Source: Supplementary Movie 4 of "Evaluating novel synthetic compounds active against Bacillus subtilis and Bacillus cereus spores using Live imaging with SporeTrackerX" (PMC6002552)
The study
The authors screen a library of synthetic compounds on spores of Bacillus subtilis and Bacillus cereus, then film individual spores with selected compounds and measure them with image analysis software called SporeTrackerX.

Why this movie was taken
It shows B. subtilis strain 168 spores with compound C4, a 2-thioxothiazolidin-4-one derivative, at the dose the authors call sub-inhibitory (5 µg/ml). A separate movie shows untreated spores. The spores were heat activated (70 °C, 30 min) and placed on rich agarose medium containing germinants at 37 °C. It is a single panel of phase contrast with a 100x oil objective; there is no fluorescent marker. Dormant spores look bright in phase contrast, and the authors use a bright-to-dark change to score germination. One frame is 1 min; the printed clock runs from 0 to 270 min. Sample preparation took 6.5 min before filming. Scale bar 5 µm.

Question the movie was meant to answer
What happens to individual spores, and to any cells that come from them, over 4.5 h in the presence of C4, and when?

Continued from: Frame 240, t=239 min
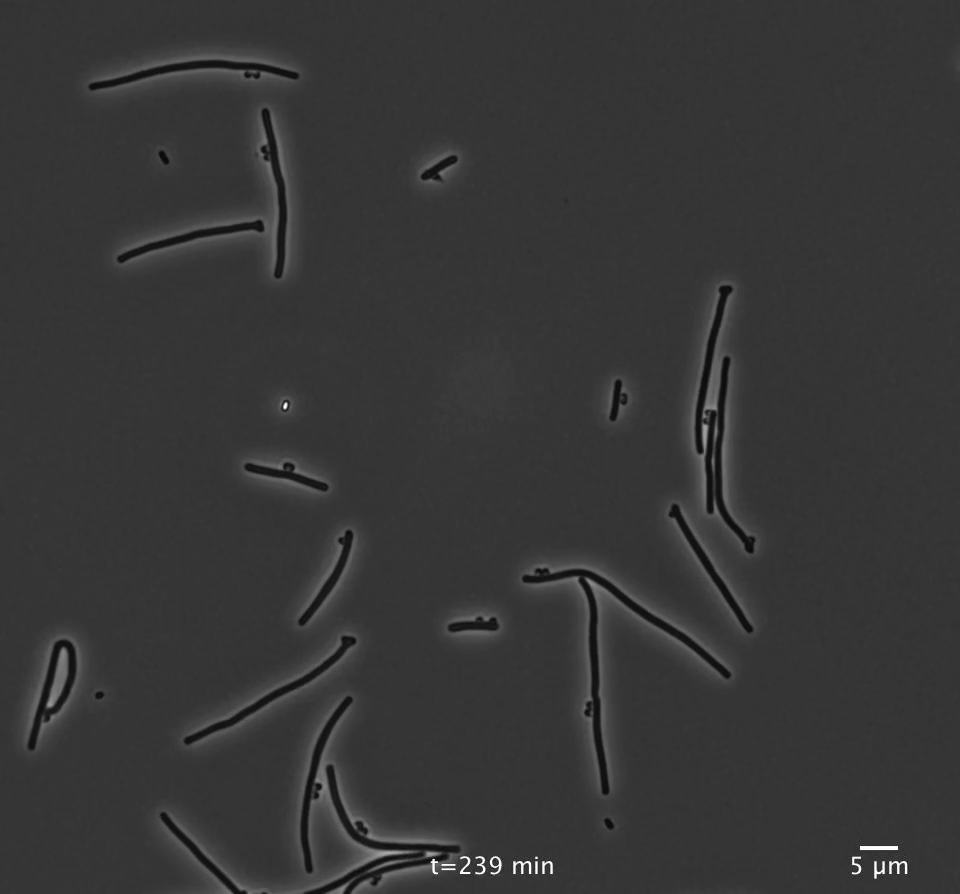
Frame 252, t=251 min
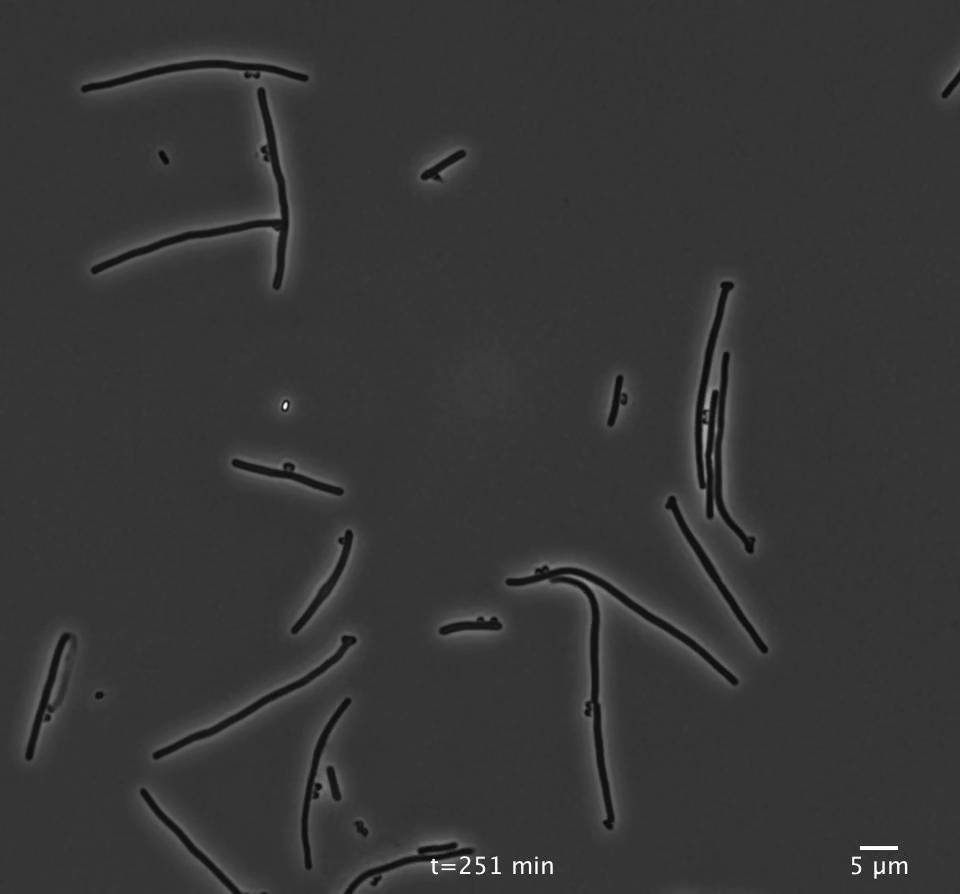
Some emerged cells are now dying by lysis, often one compartment at a time. In the looped rod, the curled half faded to a pale ghost within a minute at 242-243 min while the straight half stayed dark, so cytoplasm escaped from one half only. The sharply bent lower rod, already slow-growing, lost a segment at 243-244 min and another at 245-246 min, leaving a free coat remnant and two pieces about 4-5 µm long. Closed septa must have protected the survivors, so at least these rods were chains. A long chain lying beneath it vanished whole between 250 and 251 min, probably also by lysis.

The curved rod beside the lysed one shortened abruptly from about 27 to 24 µm between 241 and 242 min, both ends drawing in while it stayed dark, then regrew only slowly. A sudden loss of turgor, through an ion leak, is the likely reading. Another rod has swelled slightly at mid-length, with a pale centre from about 243 min, perhaps a weak wall or a leaking cell. The other sharply bent rod has nearly stalled.

Autolysins attacking de-energised cells are a plausible cause (in other work, disrupting the energised membrane can trigger autolysis, PMC10653849); bending strain or C4 could be the trigger.

Most others grew roughly 1.1- to 1.4-fold in 12 min, late starters included. The pusher's tip now slides along the bowed rod. The dormant spore is unchanged.

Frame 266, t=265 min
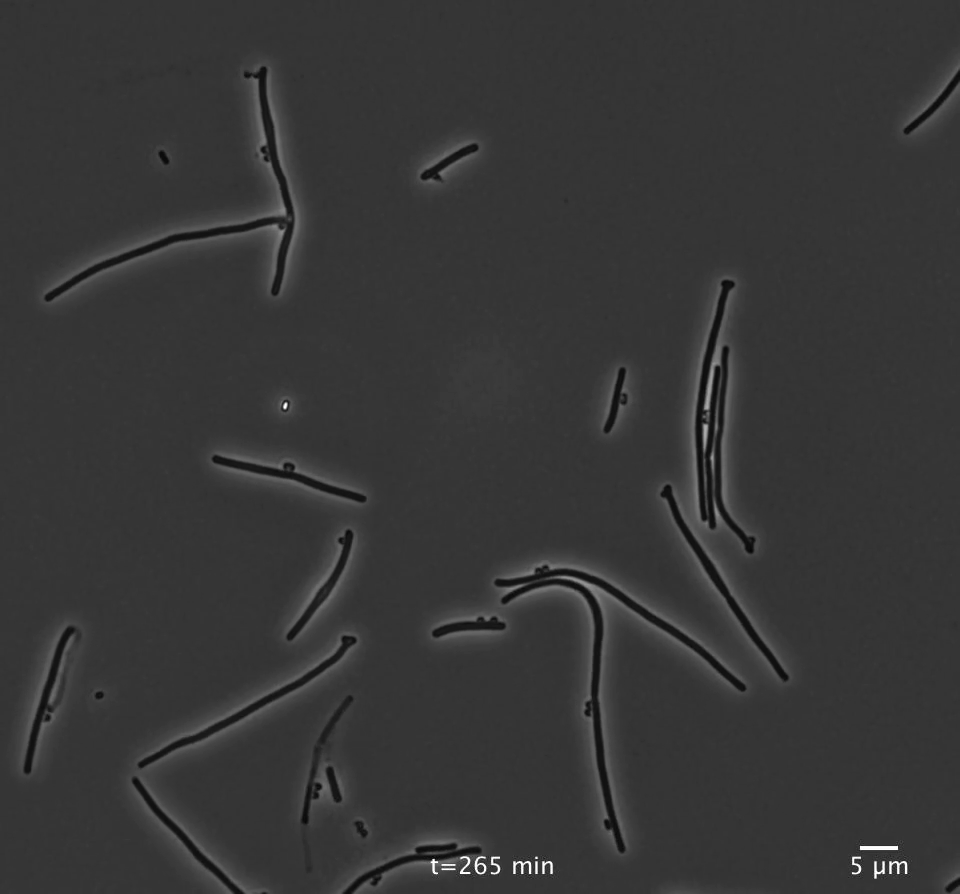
Lysis has now spread to the curved rod that had shortened abruptly: its lower end turned into a pale ghost at 255-256 min, the upper part later became grey, and one segment stays darker. Uneven loss along the rod fits a chain of septum-separated cells leaking at different times. Here the sudden shortening came about 14 min before contents were visibly lost, so failing turgor or energy supply may have left autolysins unopposed; C4's role needs the control.

A chain of about 33 µm, which had been slowing since about 230 min, also lysed. It contracted by about 2.5 µm from both ends between 260 and 261 min; by 262 min most of it was gone, leaving one dark end piece about 8 µm long, and by 263 min that was gone too. A faint granular trail marks where it lay, beside its coat remnant. Contraction followed by debris in place means bursting rather than detachment.

Survivors differ: the looped rod's straight half still grows (about 1.15-fold in 14 min), whereas the fragments of the other lysed chain do not. Elsewhere growth ranges from almost none in the sharply bent rod to about 1.4-fold in a late starter. The pusher's lower tip has slid past one of the three inert dark bodies, which stayed in place. The dormant spore is unchanged.

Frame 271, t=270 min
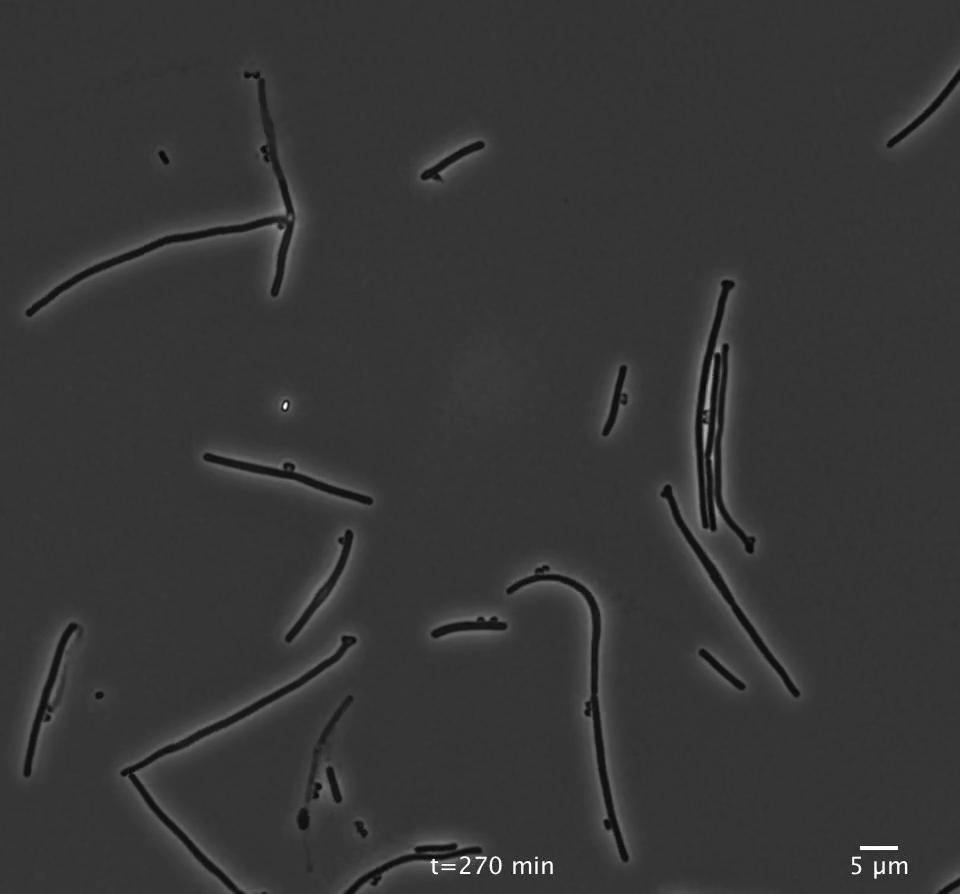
Chains are breaking up and lysing while the late starters and some older chains keep growing. The rod bowed by the pusher lost contact with a terminal piece between 266 and 267 min, across a 2-3 µm gap, probably one lysed compartment. By 268 min the rest, nearly 30 µm, was gone, leaving its coat, a dark end piece of about 8 µm and a granular trail where it had lain, as in the chain lost at 261-263 min. It therefore burst as well, and the end piece was presumably protected by a closed septum.

The upper rod abutted by a neighbour turned grey in its upper half from about 269 min, and its tip drew back about 2 µm from the abandoned coat of the lysed chain it had reached, consistent with turgor loss; its lower half stays dark. In the lysed curved rod, the remaining dark segment collapsed into a compact body by 266 min.

Late starters mostly lengthened about 1.1-fold in 5 min, while several older survivors gained only 1-3%. Thus 20 of 21 spores germinated and grew out in C4, with one still dormant. In the separate untreated movie, microcolonies of short, separating cells show no ghosts by 270 min, so the late lysis is linked to the C4 slide, though one slide of each cannot prove that C4 causes it.

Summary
Dormant *B. subtilis* spores keep a dry, CaDPA-rich core that shines in phase contrast. On germination the core presumably loses CaDPA, takes up water and turns dark; metabolism then restarts and the cell builds wall, escapes its coat and elongates. In C4, 17 of 21 bright spores had lost most or all of their refractility by 34 min, 19 by 45 min and 20 by 98 min; one stayed bright to 270 min. Three bodies dark from the start never grew and were probably dead.

Germinated cells lengthened slightly by 68 min, and most broke out of their coats at about 102-136 min, with laggards emerging up to about 203 min. They then elongated without visible separation, doubling in about 35 min up to 223 min and reaching about 30-35 µm. From about 230 min the older rods slowed. From 242 min chains lysed, some one compartment at a time, which shows that at least those rods were septate. By 270 min seven chains had lost part or all of their length, including three that vanished almost whole within 1-2 min. Late starters and some older chains were still growing.

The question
The movie shows what happens and when: 5 µg/ml C4 does not prevent germination, outgrowth or elongation in 20 of 21 spores. The untreated movie shows what probably changed. Germination was similar: 12 of 13 untreated spores germinated, half-dark at a median of about 9 min against 12 min in C4, with 3.5 min more preparation. Outgrowth was later in C4: most untreated cells were breaking out by 68-85 min. Elongation was slower, doubling in about 35 min against about 23 min. Untreated chains first broke and slid alongside each other at about 160-170 min, when roughly 35-45 µm long, and became microcolonies of short cells without visible ghosts. C4 chains seldom exceeded 35 µm, so their lack of separation may partly reflect slow growth rather than a block in division. With one slide each, slide conditions remain an alternative. Septa are not resolved in C4, so division timing stays open. The C1 movie also shows long unseparated rods and one ghost, so these late effects may not be specific to C4.

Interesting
1. Abrupt shortening can precede lysis: the curved rod shrank from about 27 to 24 µm in one minute, some 14 min before its contents leaked, and a 33 µm chain shrank by about 2.5 µm one minute before bursting. Turgor or ion loss may come first, with autolysins then opening the wall (disrupting the energised membrane can cause autolysis, mainly through LytC and LytD, PMC10653849). Bending or contact may add strain, but other contacting rods survived. Confidence is moderate for the sequence, low for the cause. Test with a membrane-potential dye, propidium iodide and *lytC lytD* mutants, with and without C4.

2. Rods appear to slip through loosely held coats: the short segment beyond a remnant about doubled while the long segment grew only 12-17%. Confidence is moderate. Labelled coat protein plus fluorescent marks on the wall would separate slippage from local growth.

3. Late starters kept doubling in about 30-40 min, with one exception, while many older chains on the same slide slowed; the small rod from the gradually dimming spore lengthened about 1.9-fold from 239 to 270 min. Heterogeneity may therefore lie in restarting rather than growth capacity, and the late decline may follow chain length or time since emergence rather than exhausted medium. Confidence is moderate, given few cells. Track germination, a ribosomal reporter, emergence and growth per spore across C4 doses.

